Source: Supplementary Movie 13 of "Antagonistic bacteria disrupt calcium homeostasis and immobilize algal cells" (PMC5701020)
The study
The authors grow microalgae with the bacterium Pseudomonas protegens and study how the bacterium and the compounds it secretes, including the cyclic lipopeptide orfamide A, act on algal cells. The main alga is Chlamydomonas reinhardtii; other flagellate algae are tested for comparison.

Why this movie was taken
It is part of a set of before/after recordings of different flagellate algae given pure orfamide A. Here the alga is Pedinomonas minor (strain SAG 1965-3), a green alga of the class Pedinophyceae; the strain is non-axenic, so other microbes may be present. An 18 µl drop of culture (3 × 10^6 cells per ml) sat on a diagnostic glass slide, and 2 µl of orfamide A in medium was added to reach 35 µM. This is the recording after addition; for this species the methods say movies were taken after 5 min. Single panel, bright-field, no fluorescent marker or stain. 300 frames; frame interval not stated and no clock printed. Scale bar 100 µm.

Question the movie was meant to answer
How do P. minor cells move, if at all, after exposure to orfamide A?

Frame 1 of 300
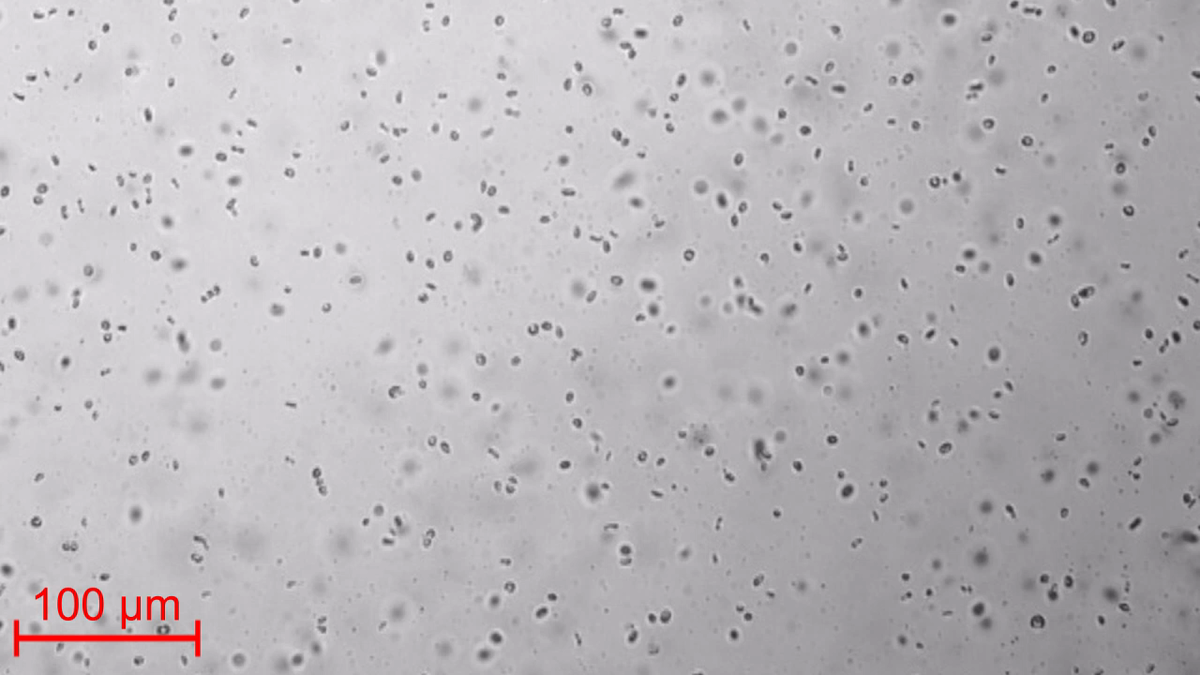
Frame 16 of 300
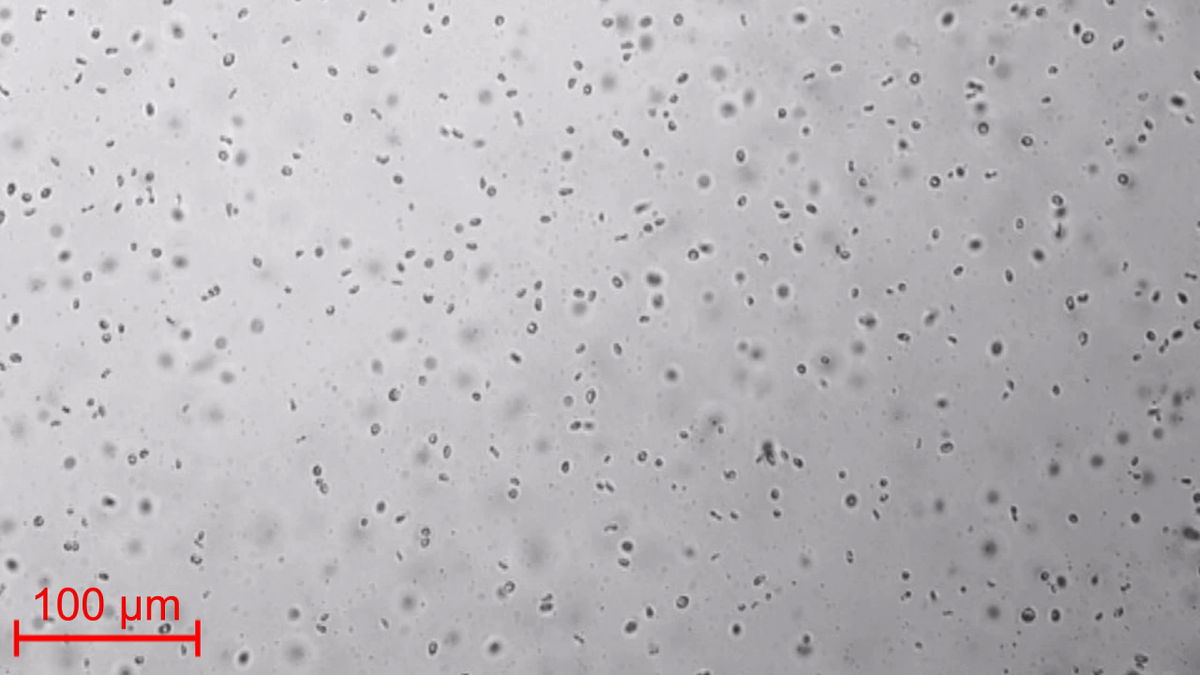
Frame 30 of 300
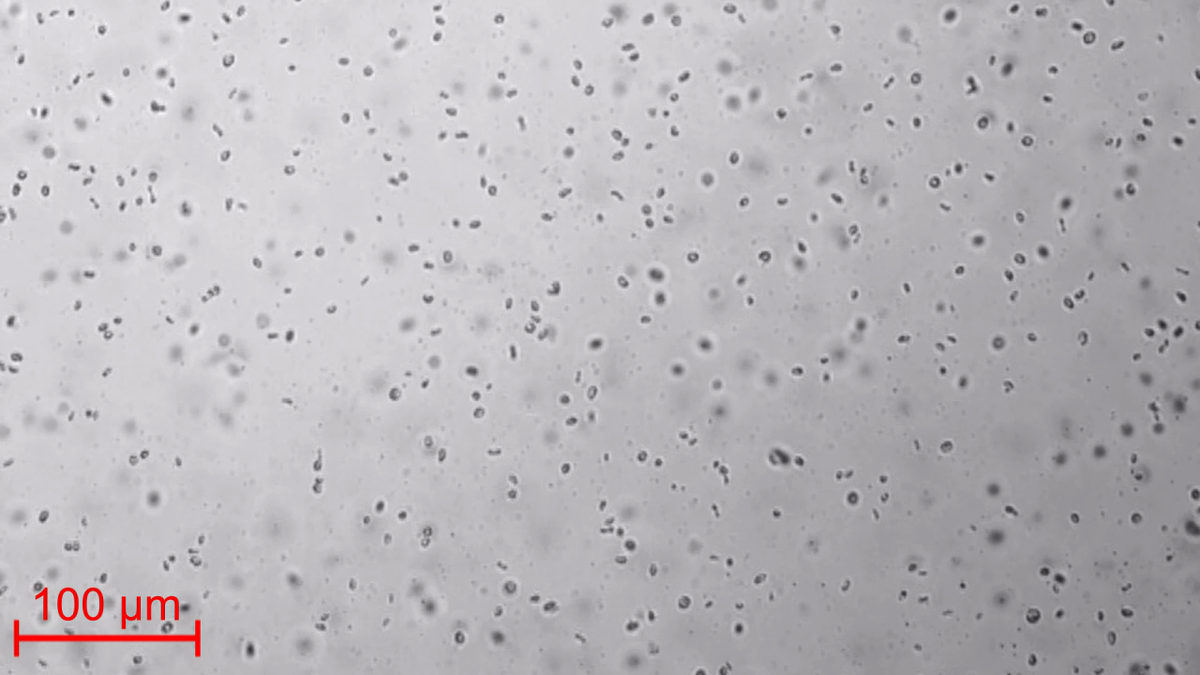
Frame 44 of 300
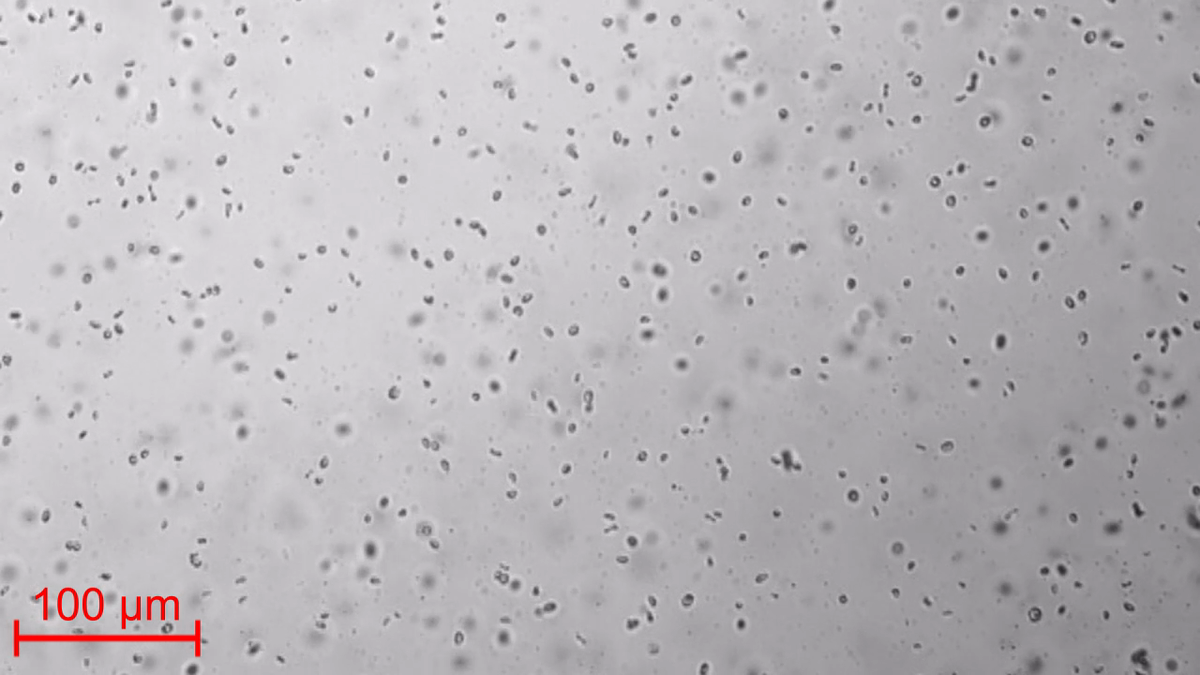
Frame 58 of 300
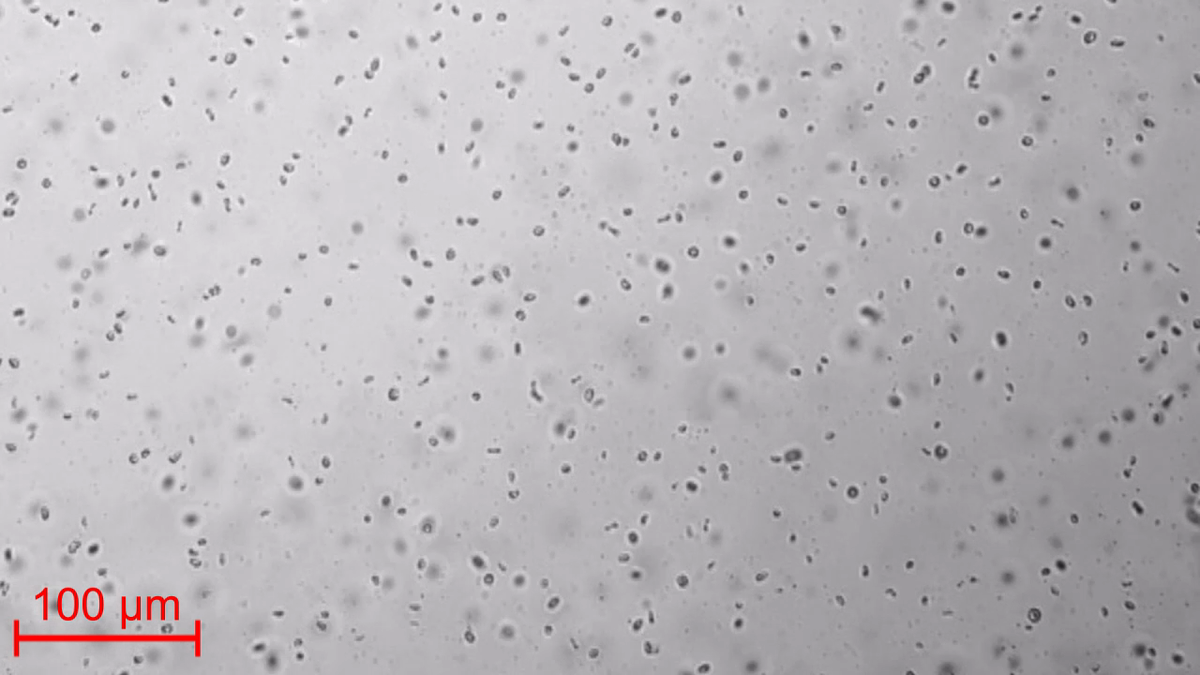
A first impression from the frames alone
Strong swimming survives 35 µM orfamide A, alongside a large stationary fraction. Seen: cells make straight, curved or variable-speed runs throughout the recording. One covers close to 400 µm and another about 215 µm, while defocused neighbours drift only a few micrometres. Established: orfamide A raises calcium and removes flagella in Chlamydomonas. Inference: the flagella of these swimmers are neither shed nor stalled, so the target or the downstream response is probably missing or weaker here. The stationary fraction means a subpopulation effect stays possible.

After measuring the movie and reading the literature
Small alga keeps swimming despite a bacterial toxin
Some cells of the green alga Pedinomonas minor still swim after the bacterial compound orfamide A is added, as the source paper already says, although in this single pair of recordings the share of cells seen moving is less than half of what it was before.

Some Pedinomonas minor cells swim after 35 µM orfamide A, in the one treated recording available. No solvent control, second treated movie, calcium trace or flagellar count exists for this species here, so cause and mechanism are untested, and one measurement speaks against "no effect".

What is seen: 74 of 1,678 track fragments span more than 100 µm, the longest 429 µm net. Fragments are not cells. Sixty-six of the 74 are nearly straight; of 20 drawn at random, 16 follow one object cleanly and four may swap identity. At any moment about 39 of 308 tracked observations move more than 5 µm in ten frames, and some 269 do not. Movers resemble the still cells in size and occur before treatment too, so a contaminating flagellate is improbable, although the flagellum is not resolved. The reader's windows mostly hold; the first run crosses the field rather than staying left of centre, and the left-side run in 175-193 appears in a projection, not as a long track.

Controls separate at larger displacements. At one setting, 588 of 20,029 observations exceed 20 µm in Movie 13, against 14 of 13,999 in treated C. reinhardtii and 56 of 18,737 in treated Chlamydomonas sp.. At 5 µm they do not separate, because those drops flow. Treated Euglena were seen moving by eye only.

The paper already reports this: Table 1 says no loss of motility and Methods says "still has no effect" after 5 min. Figures 2, 4, 5 and 6 do not show P. minor. Its Discussion makes the same inference of specificity, and a 2024 review repeats the result.

Against an unqualified reading, the moving fraction is 12.7% after and 31.0% before, and the fast class 4.2% against 8.7%. Two further detection scales and a tracker-free test agree. Swimmers are not slower, assuming a similar frame interval, which non-mover jitter supports indirectly. Settled cells in focus, flow, field choice, dilution and minutes on the slide all differ between the two movies; handling alone may matter, since control C. reinhardtii also lose flagella at a measurable rate. I give a real partial effect about 15%.

Verdict: the observation is confirmed and already published. Working flagella may be inferred only for cells that swim. A missing or weaker target is plausible but untested; breakdown by companion microbes is possible and poorly supported (24 h in published work). Low interest; only the uncontrolled count is extra.

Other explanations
(1) Contaminating flagellate: about 3%. Against: movers (n=114 fragments) and stationary objects (n=298) have similar size, median area 18.3 and 20.1 µm², and the same kind of movers is seen before treatment. The single flagellum is not resolved. Counter-measurement: objects are smaller after than before (movers 18.3 vs 22.7, still 20.1 vs 22.6 µm²), which focus or brightness could cause.
(2) Drift or tracker linking errors make the runs: under 2%. Against: 16 of 20 checked fragments clean, many directions, drift below 0.4 µm per 10 frames.
(3) The lower moving fraction comes from settling, field or depth, dilution, minutes on a slide or phototaxis: about 75% sufficient. For: non-movers rise from 168 to 269 per frame; flow differs. Against: absolute movers also halve, more than 10% dilution gives.
(4) A partial effect of orfamide A or solvent: about 18%. For: direction holds at three detection scales and without tracking. Against: one pair of movies, no control, swimmers not slower.
(5) Orfamide broken down by companion microbes in this non-axenic strain contributes to survival: about 10%, untested. Mycetocola cleaves orfamide A, shown over 24 h (PMC11009677), far longer than 5 min.

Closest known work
Nearest: PMC5701020 (source, opened): same observation and same inference of Chlorophyceae specificity. What is left as new is only an uncontrolled count of the moving fraction in one movie pair. PMC10974524 (review, opened): repeats that selected Pedinomonaceae and Euglenophyceae are not deflagellated, and cites Hou et al. 2023 (not opened) for TRP5, TRP11, TRP15/ADF1 and TRP22 in C. reinhardtii. PMC11009677 (passages opened): orfamide A immobilises C. reinhardtii within about 1 min and can be cleaved by Mycetocola; no P. minor in the passages returned. PMC7358129 (abstract only): other TRP agonists deflagellate C. reinhardtii; no P. minor in the abstract.

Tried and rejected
Stage drift and repeated frames (none). Detection scale or tracker as cause of the before/after gap (scales 2.5, 3.5 and 5 and a tracker-free test agree; the scale-5 run on Movie 12 that timed out in a check was repeated on 120 frames). Detection contrast (gap persists at usable thresholds). Linking errors (16 of 20 sampled fragments clean, 4 doubtful). Size difference between movers and still cells (small). Whole-image correlation agrees for P. minor (lag 10: 0.50 after, 0.28 before) but Movies 3 and 7 also decorrelate (0.44, 0.53) through drift, so it does not separate species. Likewise the >5 µm class does not separate them: Movie 3 gives 20.2% and Movie 7 16.4%, both above Movie 13 (7.6%) at the same setting, because of uneven flow; only >10 and >20 µm were used there. Movie 12 has more flow than Movie 13 (about 0.7-1.2 against 0.1-0.4 µm per 10 frames), which could inflate its >5 µm class but hardly >20 µm. No other P. minor lipopeptide report found.

